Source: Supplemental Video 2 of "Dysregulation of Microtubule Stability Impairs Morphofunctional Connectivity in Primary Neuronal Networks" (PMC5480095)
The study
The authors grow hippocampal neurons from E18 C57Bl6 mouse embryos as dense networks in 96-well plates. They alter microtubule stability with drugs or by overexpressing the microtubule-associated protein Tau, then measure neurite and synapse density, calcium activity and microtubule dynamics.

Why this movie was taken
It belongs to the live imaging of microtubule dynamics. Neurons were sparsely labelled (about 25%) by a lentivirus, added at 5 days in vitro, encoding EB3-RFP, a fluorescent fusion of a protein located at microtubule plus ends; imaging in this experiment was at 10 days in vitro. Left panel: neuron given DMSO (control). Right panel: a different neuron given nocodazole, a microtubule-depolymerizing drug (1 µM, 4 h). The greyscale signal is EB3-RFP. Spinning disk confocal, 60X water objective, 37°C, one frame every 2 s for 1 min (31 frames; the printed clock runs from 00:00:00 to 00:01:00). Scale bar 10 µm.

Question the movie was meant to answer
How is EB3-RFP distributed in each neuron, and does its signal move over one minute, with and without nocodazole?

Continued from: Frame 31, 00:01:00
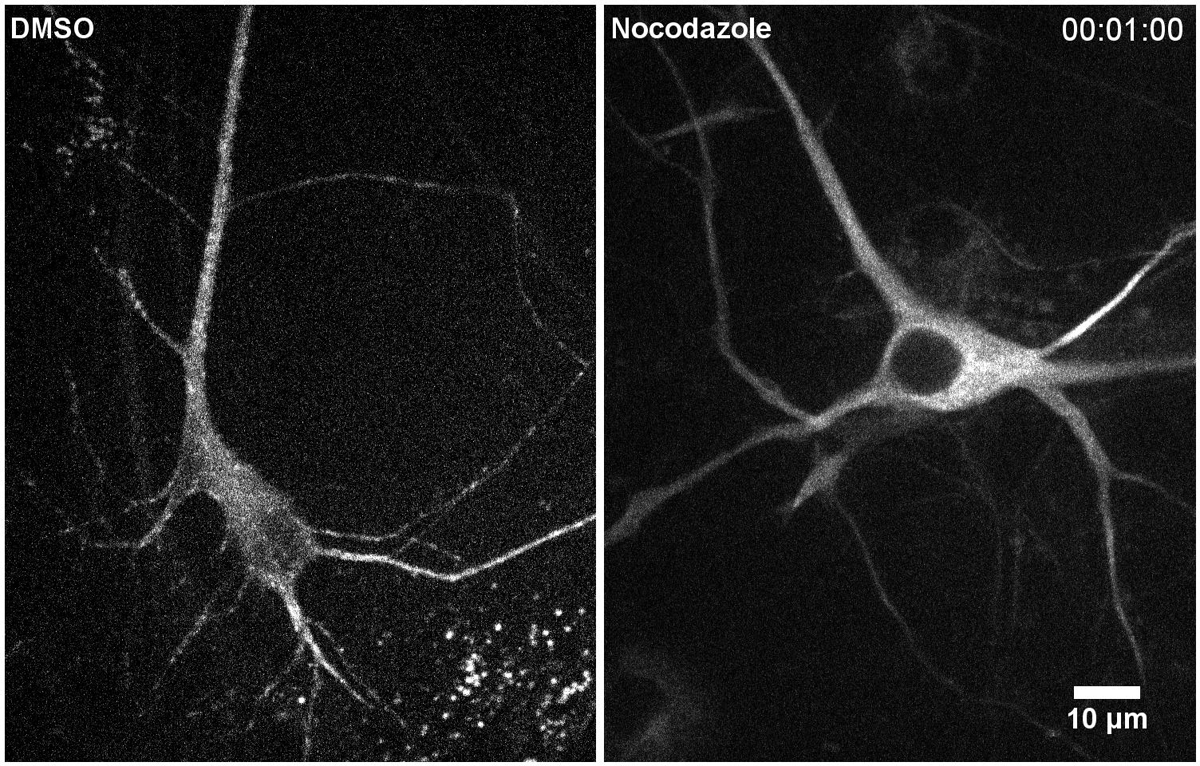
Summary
Neurons extend microtubules by adding GTP-tubulin at plus ends. EB3 binds the fresh lattice and leaves as it ages, so growth should appear as a moving comet over a background of unbound EB3-RFP.

The control neuron carried EB3-RFP comets through the whole minute in its curving neurite, looping branch, side branches, thick dendrite and bright proximal process. They moved away from the soma at about 0.15–0.3 µm/s, so these growing plus ends point distally. Several in the looping branch were followed for 60 s, covering about 13 µm each. One in the curving neurite ran about 11 µm in 40 s, paused from about 40 to 48 s, then probably resumed. In a short link beside the bright process, comets moved in opposite directions. No tracks could be resolved in the soma.

The nocodazole-treated neuron kept smooth EB3-RFP and no travelling spots from 0 to 60 s, as expected if the drug suppresses tubulin addition. Its arbor stayed intact, so resistant microtubules probably remain.

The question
EB3-RFP is beaded in the control neuron's fine neurites and smooth through the treated neuron's soma and processes, excluded from its nucleus. This difference is clear at 0, 16, 32, 48 and 60 s. Control signal moves throughout, from 0 to 60 s, overwhelmingly outward; following this needs the consecutive 2 s frames. No signal travels in the treated neuron's traced processes.

The movie therefore answers both parts for these two neurons: many moving plus ends with DMSO, none detected with nocodazole. Comets with the control's relative contrast should have been visible in the treated unsaturated processes, but much weaker ones, or comets in the bright soma, could be missed, and one neuron per condition cannot establish a drug effect.

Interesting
1. Both neurons keep one bright process near the soma (0–60 s), but only the control's shows outward comets, at about 0.15 µm/s. EB3 may bind stable lattice in the axon initial segment, where TRIM46 is known to protect microtubules from nocodazole (PMC6839619). I am confident of the control's comets, less of the identity; the treated process is close to display saturation. Ankyrin-G staining would test identity; FRAP, with a soluble fluorescent fill to correct for volume, would test binding.

2. The control neuron's side branch brightens and dims along its length and toward its tip (0–60 s) as comets run out along it. Its tip signal creeps outward at about 0.1 µm/s from about 28 s, along a thin end segment that is already visible earlier, so this looks like a microtubule entering the tip more than new outgrowth. Confidence is moderate; slight bending also contributes. A membrane marker and an actin reporter, with and without nocodazole, would separate microtubule entry from branch motility.

3. The treated nucleus holds about 13% of its cytoplasm's signal and the control nucleus about 45%. More cytoplasmic EB3-RFP, from comet loss or simply higher expression, could explain this, as could focal plane. Confidence is low. Imaging the same neuron before and after drug, then after washout, would separate these.

